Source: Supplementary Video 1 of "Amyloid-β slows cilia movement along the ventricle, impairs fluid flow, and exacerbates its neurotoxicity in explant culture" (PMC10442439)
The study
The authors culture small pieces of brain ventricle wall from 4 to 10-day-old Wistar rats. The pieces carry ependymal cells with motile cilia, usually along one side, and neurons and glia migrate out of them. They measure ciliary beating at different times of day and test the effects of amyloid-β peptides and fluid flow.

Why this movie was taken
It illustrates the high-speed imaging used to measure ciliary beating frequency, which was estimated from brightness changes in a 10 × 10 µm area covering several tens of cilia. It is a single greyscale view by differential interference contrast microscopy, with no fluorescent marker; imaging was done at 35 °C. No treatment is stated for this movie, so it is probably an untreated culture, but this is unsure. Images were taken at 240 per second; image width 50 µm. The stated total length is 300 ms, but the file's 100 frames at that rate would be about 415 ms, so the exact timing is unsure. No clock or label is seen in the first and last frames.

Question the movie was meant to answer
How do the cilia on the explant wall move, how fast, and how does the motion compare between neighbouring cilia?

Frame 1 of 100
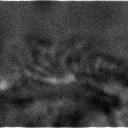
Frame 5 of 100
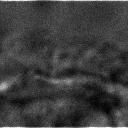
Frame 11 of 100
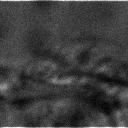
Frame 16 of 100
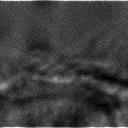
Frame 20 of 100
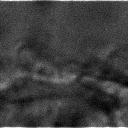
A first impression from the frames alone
A brightness-based readout could report twice the true beat frequency at some spots on the same wall. Seen: the full posture recurs about every 33-39 images. The same places can also darken about half a cycle later in a different pattern, for example the sloping-flank surface in frames 11-17 and again more weakly near frames 34-35. The earlier analysis in the notes found local averages peaking near 14 Hz at some spots and near 7 Hz at others; I did not re-measure this. Inference: shafts cross a fixed area twice per beat, so intensity can dip twice. Brightness in a 10 × 10 µm area is the study's frequency measure, so area placement could add a two-fold error, and a treatment that changes only stroke shape could look like a frequency change.

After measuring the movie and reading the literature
Measuring-spot placement can double the apparent cilia beat
In one short movie the cilia repeat their stroke about every 36 frames, yet 78 of 350 overlapping 10-micrometre squares near the wall vary mostly twice per stroke, so a brightness reading can be two-fold wrong at some spots; the cause is not settled.

What cannot be tested comes first. There is one compressed movie of fewer than three beats, no raw data, no second explant and no treatment. Nothing here shows that any published frequency is wrong.

Ependymal cilia sweep out and back once per beat, and this study reads their frequency from the brightness of a 10 µm square. The first reader suspected that some squares report twice the true rate.

That is seen in this movie. The whole picture returns to the same posture about every 36 frames, not at 18. Of 350 overlapping squares, 78 are dominated by the second harmonic; the count is 94 when only first and second harmonics are compared. Doubling recurs: 64 windows are doubled in both the first and last beat, about 23 expected by chance, although 33 of 97 are lost. In 39 windows whose brightness repeats at half a beat, the local pattern does not (correlation -0.25, against 0.67 after a full beat), so these cilia are not beating twice as fast. But the squares overlap heavily: one disjoint tiling has 0 of 10 doubled, and a wall-hugging row averages 20% with an equally large spread. Most squares give the right rate.

The proposed reason, shafts crossing a spot twice, is neither shown nor excluded. About a third of 2 µm spots are already doubled (110/306), as it would predict. But that share is the same in doubled and other squares, and does not predict which square doubles (AUC 0.49; 0.51-0.53 when tested on a separate beat). Flow at the two dips was opposite in 51 of 92 windows, no more than the base rate, a weak test.

What sets doubled squares apart is loss of the once-per-beat signal when local phases are summed. Two measurements limit this. Most of that association is arithmetic: random phases give AUC 0.82-0.89, against 0.93 observed. And averaging lowers doubling on the whole, from 115/306 at one pixel to 52/306 at 10 µm. The published square size therefore reduces the problem without removing it. I give this phase-sum explanation about 55%.

The paper reports 36-48 Hz. The movie shows about 6.7 Hz at 240/s, or 9 Hz over 300 ms; a factor of two cannot bridge this, and uneven frame steps make its clock unreliable. Fig. 1 shows no brightness trace; Figs. 2-4 show no CBF.

The nearest paper compares optical readouts of rat ependymal cilia and finds a two-fold halving, but no doubling. Pooling many squares agrees with counting, and cilia harmonics are known. This is a modest new case of a known kind of error.

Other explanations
1. Outward and return crossing of a fixed spot (first reader). As the source of local 2f: plausible and untested (no single shaft was tracked). As what selects doubled 10 µm squares: about 25%. For: about a third of 2 µm spots are already doubled (110/306). Against: that share is no higher in doubled squares. Wall-parallel flow was opposite at the two dips in 51/92 windows, against a 59% base rate; vectors opposed in 47/92; in the right patch only 27%. In the left-lower and middle groups 66-67% were opposite, slightly favouring it. The coarse flow makes this a weak test.
2. Antiphase tufts in one square: sub-case of the best explanation, not distinguished.
3. Cilia truly twice as fast there: about 2%; local pattern correlation at half period is negative.
4. Compression, flicker or uneven frames as cause of doubling: about 5%. Against: low background SD, recurrence in 64 windows over separate beats, persistence after re-timing. They do spoil absolute Hz.
5. Other or several causes: about 13%.
Timing only: stroboscopic or slowed export could explain the low apparent rate; not tested.

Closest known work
Nearest: PMC3555703 (opened at passages), rat ependymal cilia counted by high-speed video against photomultiplier and photodiode: 36.4, 38.4, 18.8 Hz at 37°C. Same: a light-intensity readout can be two-fold wrong against counted strokes. Differs: a halving, attributed to cycles missed at video rate; the photomultiplier shows no doubling, which argues against a general problem.
PMC3607980 (opened at passages): ciliaFA, up to 1,600 intensity ROIs, dominant FFT peak, mean difference from counting -0.05 Hz, also against a general two-fold error when many ROIs are pooled.
PMC13672628 (opened at passages): per-pixel spectra averaged after the transform show higher harmonics as less prominent peaks, because motion is not purely harmonic. Same: harmonics of the beat. Differs: 2f does not dominate.
PMC9178357 (opened at passages): frame-rate needs, dominant FFT peak; no harmonic discussion found.
PMC9978471 (opened at passages): two velocity peaks per beat, power and recovery; different signal.
PMC10394421, PMC2791093, PMC6467870, PMC11354199, PMC5799192 (opened, keyword search only): no doubling statement found. PMC5651853 (opened at passages): ependymal beat types; not the cause here.
Left as new: a count of where 2f dominates at the published ROI size in one movie, and that local 2f content does not predict it.

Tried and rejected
Corrected from the first version: (a) I used the fall of doubling with window size as support for averaging as the cause; it is evidence against averaging as net source. (b) I called AUC 0.93 evidence; a random-phase null gives 0.82-0.89. (c) I suggested slowed export was likelier than an error in the published values; nothing here tests that, so it is withdrawn.
Rejected: duplicate or blended frames (noise correlation about 0); a true half-period beat; uneven timing as sole cause of doubling; a strong hidden 36-48 Hz beat (power about 1,000-2,200 against 26,600 at 7.5 Hz; cannot exclude aliasing in the export). Not settled: double crossing. Naive peak counting gave more than 1.5 peaks per beat in 35% of windows, but median 1.14, and depends on prominence.
Missing tests that cannot be run: raw images, other explants, treatments, single-shaft tracking at this resolution.

